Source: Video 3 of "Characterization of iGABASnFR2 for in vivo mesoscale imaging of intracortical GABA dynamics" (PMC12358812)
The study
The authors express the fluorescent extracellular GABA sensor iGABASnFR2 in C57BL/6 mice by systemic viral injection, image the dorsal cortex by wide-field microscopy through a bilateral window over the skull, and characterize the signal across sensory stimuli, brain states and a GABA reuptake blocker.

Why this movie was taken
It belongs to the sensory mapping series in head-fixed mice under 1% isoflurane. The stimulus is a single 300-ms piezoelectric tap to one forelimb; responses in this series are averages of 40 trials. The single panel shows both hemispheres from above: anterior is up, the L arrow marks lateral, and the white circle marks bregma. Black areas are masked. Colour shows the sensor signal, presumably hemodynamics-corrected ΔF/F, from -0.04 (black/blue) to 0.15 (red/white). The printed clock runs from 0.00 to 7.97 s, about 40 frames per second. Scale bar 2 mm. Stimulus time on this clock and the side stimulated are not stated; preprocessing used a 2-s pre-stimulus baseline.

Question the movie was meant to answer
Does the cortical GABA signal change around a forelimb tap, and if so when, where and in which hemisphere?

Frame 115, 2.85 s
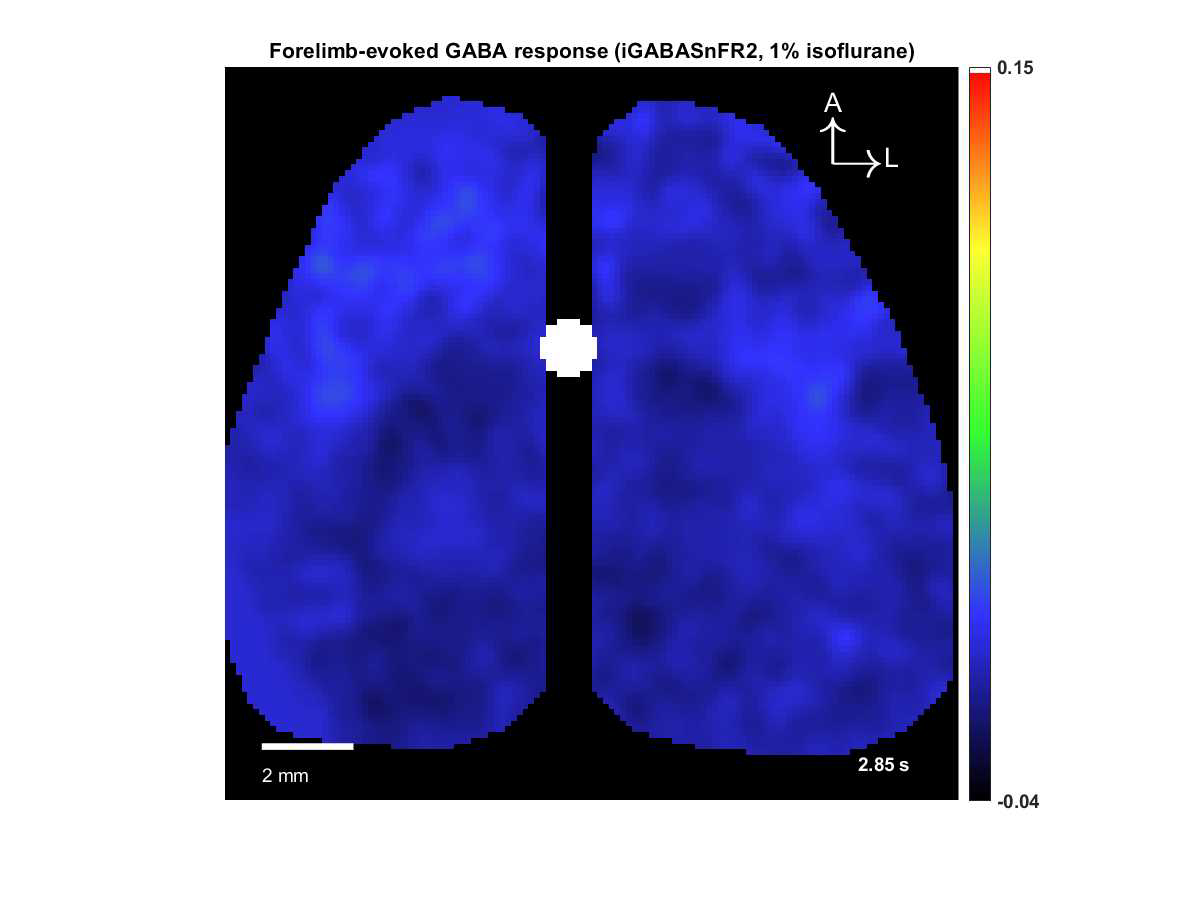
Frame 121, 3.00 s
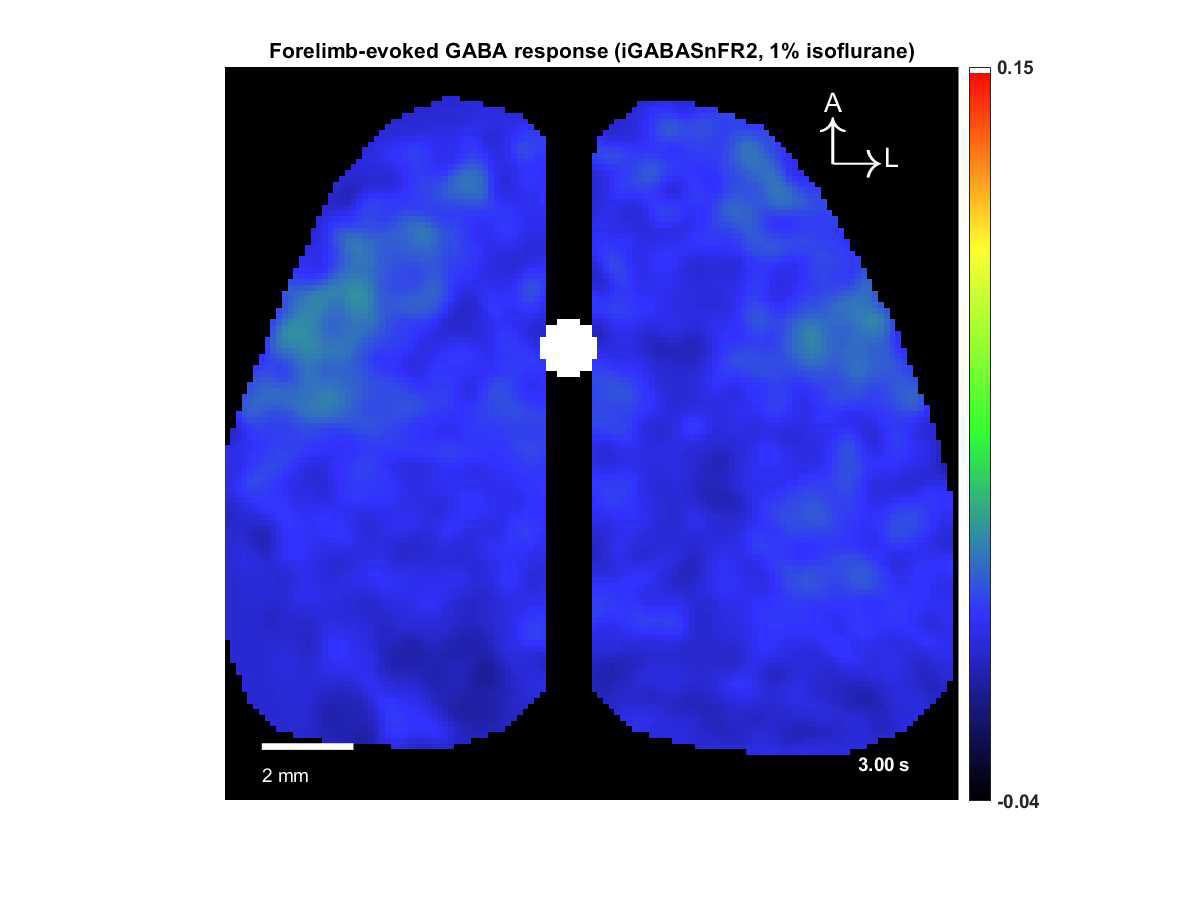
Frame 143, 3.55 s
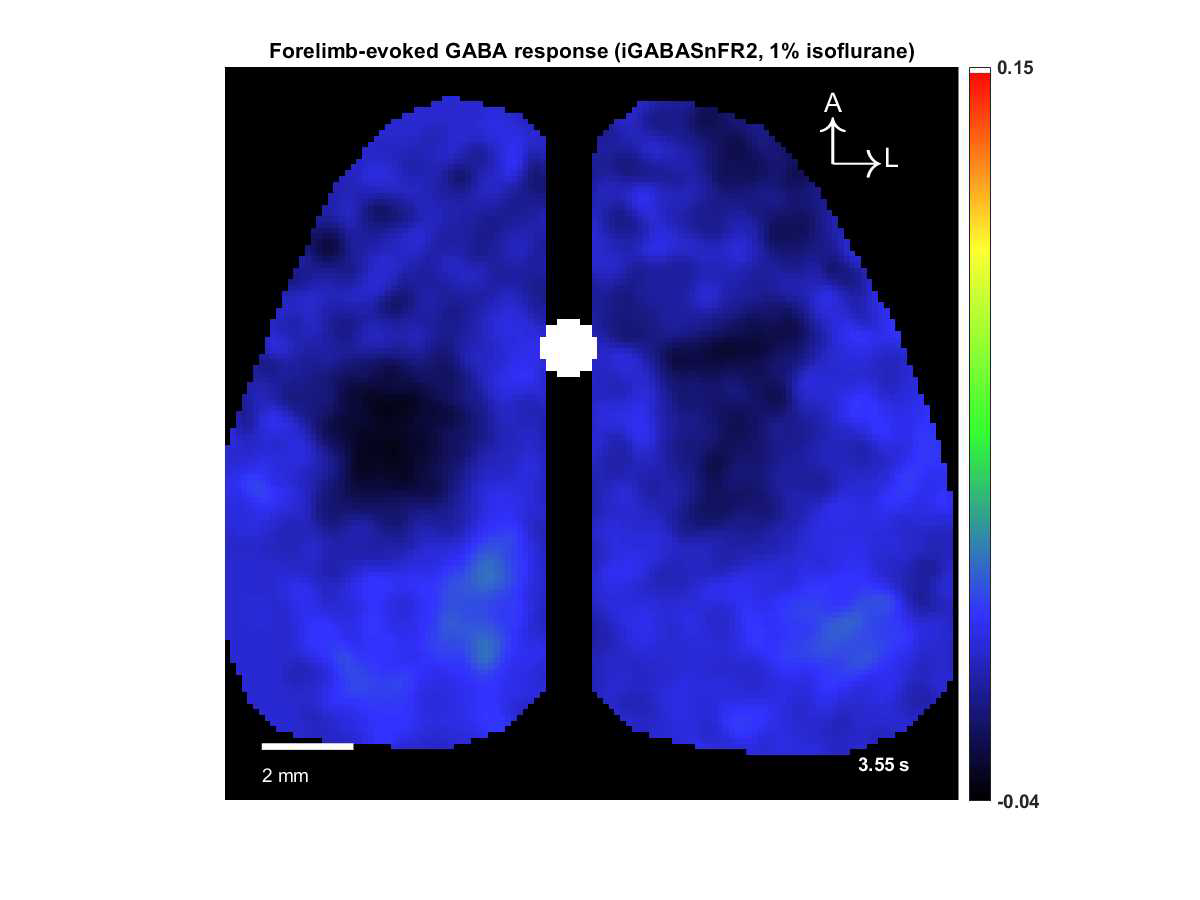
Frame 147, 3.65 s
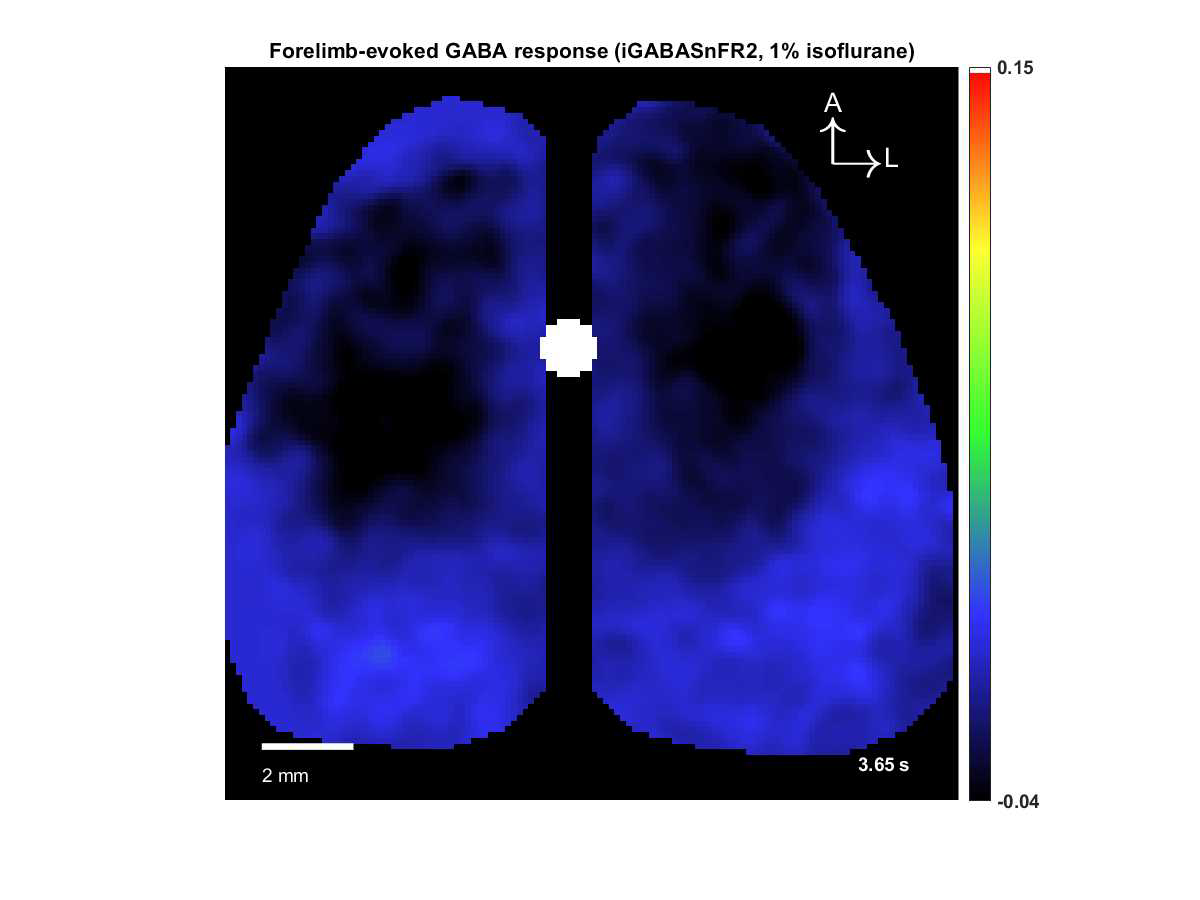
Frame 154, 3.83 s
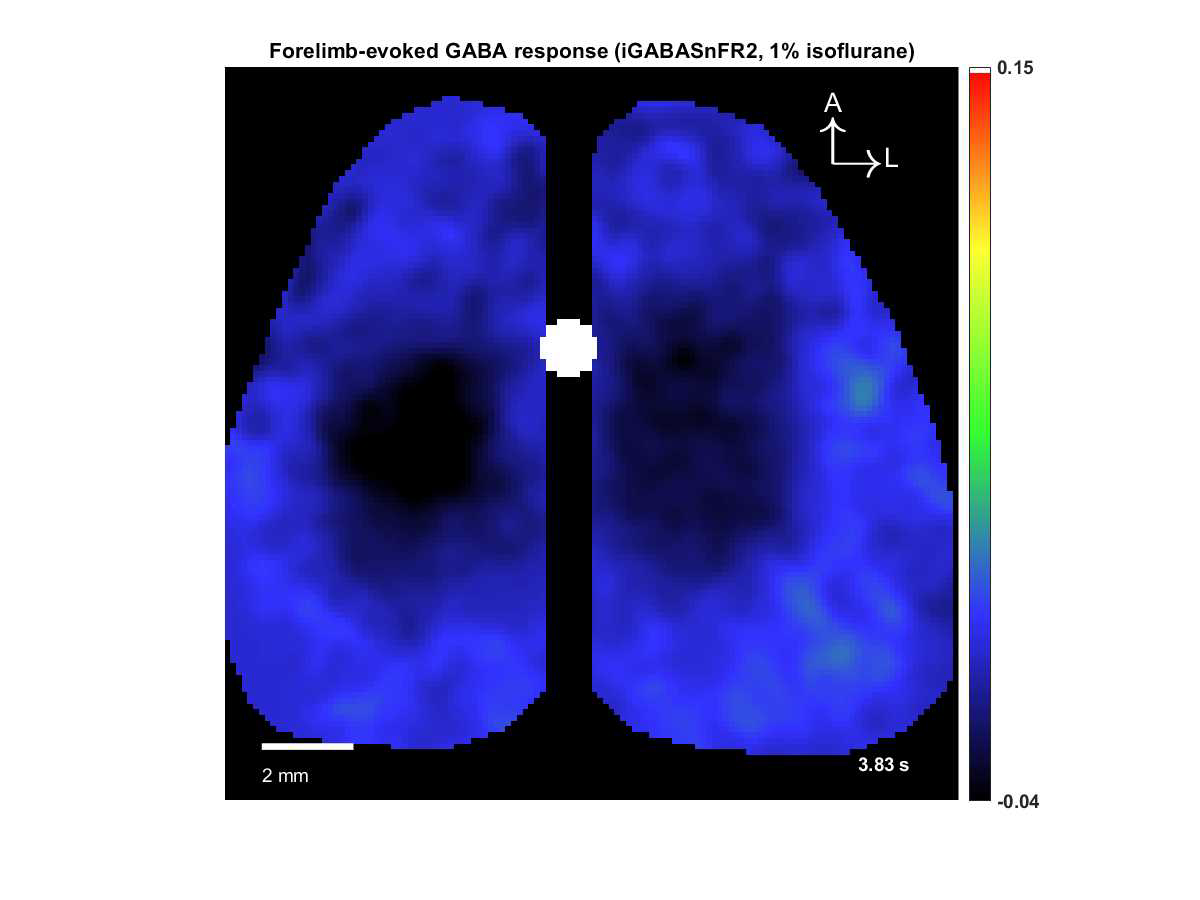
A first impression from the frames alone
The evoked GABA response may be two overlapping parts: a one-sided forelimb focus and a later, bilaterally symmetric parietal focus. Seen: near the peak (frame 128) the right response is elongated, with its maximum near bregma level and a broad shoulder behind it. The left focus has almost the same distance from the midline, but its AP position matches the right shoulder rather than the right peak. The notes put both the right shoulder and the left focus about 40 ms behind the right forelimb onset. Inference: the left response may be homotopic after all, mirroring a second right component. That would fit fast contralateral thalamic recruitment of interneurons followed by a shared bilateral stage in probable hindlimb/trunk or parietal cortex. Alternatives are vibration reaching the hindlimbs or trunk, and local posterior spread on the right that happens to match the left in time.

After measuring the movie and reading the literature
Paw tap reaches paired spots behind forelimb cortex
In one 40-trial average, a forelimb tap raised the GABA signal first in the opposite-side forelimb area and about 50 ms later in two roughly mirrored spots over 1 mm further back, near the hindlimb response of the companion movie, while the other forelimb area stayed almost silent.

Everything here comes from one event: a 40-trial average in one mouse. No other movie taps a forelimb, and no limb, callosal or anaesthetic control exists, so cause and generality are untested.

The opposite forelimb cortex should respond first and, if the callosum links mirror points, its twin later. The twin stays almost silent: 0.010, below its pre-stimulus excursions. The right focus appears at 2.05 mm lateral and bregma level; the left response is equally lateral but about 1.25 mm further back.

The first reader proposed that the left spot mirrors a second right-hand part. Position and timing agree. The right peak stays put while signal 1 mm behind it grows from 0.029 to 0.095, against 0.018 in front. A free fit puts this second part at AP -1.3 to -1.4, like the left focus. The shoulder lags the forelimb focus by 52 ms (33-69), the left focus by 43 ms (21-56), with no detectable difference between them.

Tests of whether the shoulder is truly separate went less well. Blind decomposition did not isolate it. A blurred forelimb map fits as well as the mirrored left map. A smoothly delayed copy of the forelimb trace explains 92% of the shoulder's time course, latency climbs gradually from front to back, and the mirror correlation is matched in 4 of 71 spontaneous windows. Part of the reader's own refutation condition is thus not excluded.

The hindlimb movie gives a landmark. The left forelimb-evoked map resembles its left focus (0.78), not the mirrored forelimb focus (0.18). Yet the zone lies 0.3-0.4 mm behind the hindlimb foci, so trunk or parietal cortex is possible. Within this clip posterior sites couple across the midline at about 0.84, forelimb at 0.54, but the paper's Fig. 6d shows nearly equal coupling across six mice, 0.96 and 0.93.

My reading, by inference, is spread from forelimb cortex into a posterior zone recruited on both sides. Vibration from the 300-ms pulse burst, and smooth spread plus an unrelated ipsilateral response, remain open.

The paper plots the pattern in Fig. 2a(iii); the passages read do not mention it. A rat voltage-dye study already reports forepaw spread to the hindpaw focus and a non-mirrored posterior ipsilateral focus (PMC3400596); a mouse study calls the ipsilateral response homotopic (PMC6814845). New here are the GABA readout and the approximate mirror match, once. An ipsilateral ROI at the mirrored forelimb site would miss this animal's response, and the '2 mm' bar is about 1.06 mm.

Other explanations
1) Vibration reaching hindlimbs or trunk (about 20%). For: a 300-ms burst of 1-ms pulses with 3-ms gaps, although Methods say a single 300-ms tap. Second zone near the hindlimb map. Against: in the hindlimb movie the right leads the left by 20-22 ms at four fixed thresholds (partly an amplitude effect), here they are level within -37 to +11 ms. Bilateral vibration is not excluded.
2) Smooth posterior spread on the right plus an independent, non-mirrored ipsilateral response (about 25%). For: isotropically blurred forelimb map (sigma 1 mm) plus the original fits 94.4%, as well as the mirror template; delayed copy fits 92% and right latency is graded. Against: growth is posterior, not isotropic; free fits match across the midline within about 0.15 mm, which would be chance.
3) Haemodynamic, motion or display artefact (about 5%). For: cpSFGFP forelimb row rises diffusely on both sides, trace with a wide SEM. Against: that rise is anterior/lateral without paired foci; 50-ms onsets are too fast for blood; no saturation or repeated frames.
4) Head tilt or bregma error (under 2%): hindlimb and whisker pairs differ by 0.2 mm or less in AP.
5) Left forelimb site blind (under 3%): it rises by 0.061 in the hindlimb movie, if that is the same or a comparable preparation.

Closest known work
Nearest, PMC3400596 (opened): voltage dye, rat, urethane, paw shocks. SAME: contralateral forepaw response starts at one focus, spreads medially and posteriorly, reaches the hindpaw focus in 100% of animals, 61% smaller and 8.6 ms later; ipsilateral stimulation activates foci that do not match the contralateral one, including a posterior somatosensory focus, later and weaker. DIFFERS: voltage not GABA, rat not mouse, an extra medial motor focus, and no test that the posterior ipsilateral focus mirrors the contralateral spread zone.
PMC6814845 (opened): voltage dye, mouse, 1% isoflurane, forelimb and hindlimb shocks, bilateral window. SAME: contralateral spread and delayed ipsilateral response. DIFFERS: calls the ipsilateral response homotopic.
PMC12358812 (source, opened). PMC12999171 and PMC13735383: openings only, GABA sensor papers.
LEFT AS NEW: the GABA readout in mouse, and the approximate mirror match between the ipsilateral focus and the contralateral spread zone, in 1 recording.

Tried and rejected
Raw latencies: rejected, a slow pre-stimulus rise gave 20% times such as -9 ms. NMF/SVD: did not separate two parts. Early-forelimb-plus-mirror template: fits no better than a blurred forelimb map. Delayed-copy test: did not reject a copy; its fitted delays (22 ms forelimb to shoulder, -8 ms forelimb to left, 22 ms left to shoulder, with blur) disagree with the half-rise delays, so exact lags depend on method. Residual mirror correlation: 4 of 71 overlapping windows as high. 20% onsets (left 41 ms, shoulder 70 ms) suggest the left may start earlier, but noise SDs are 21 and 14 ms. Hindlimb movie saturates from frame 127; only frames 124-126 used. Head tilt, blind left cortex, saturation and repeated frames dropped. Title searches for mouse interhemispheric voltage-dye papers did not find them.

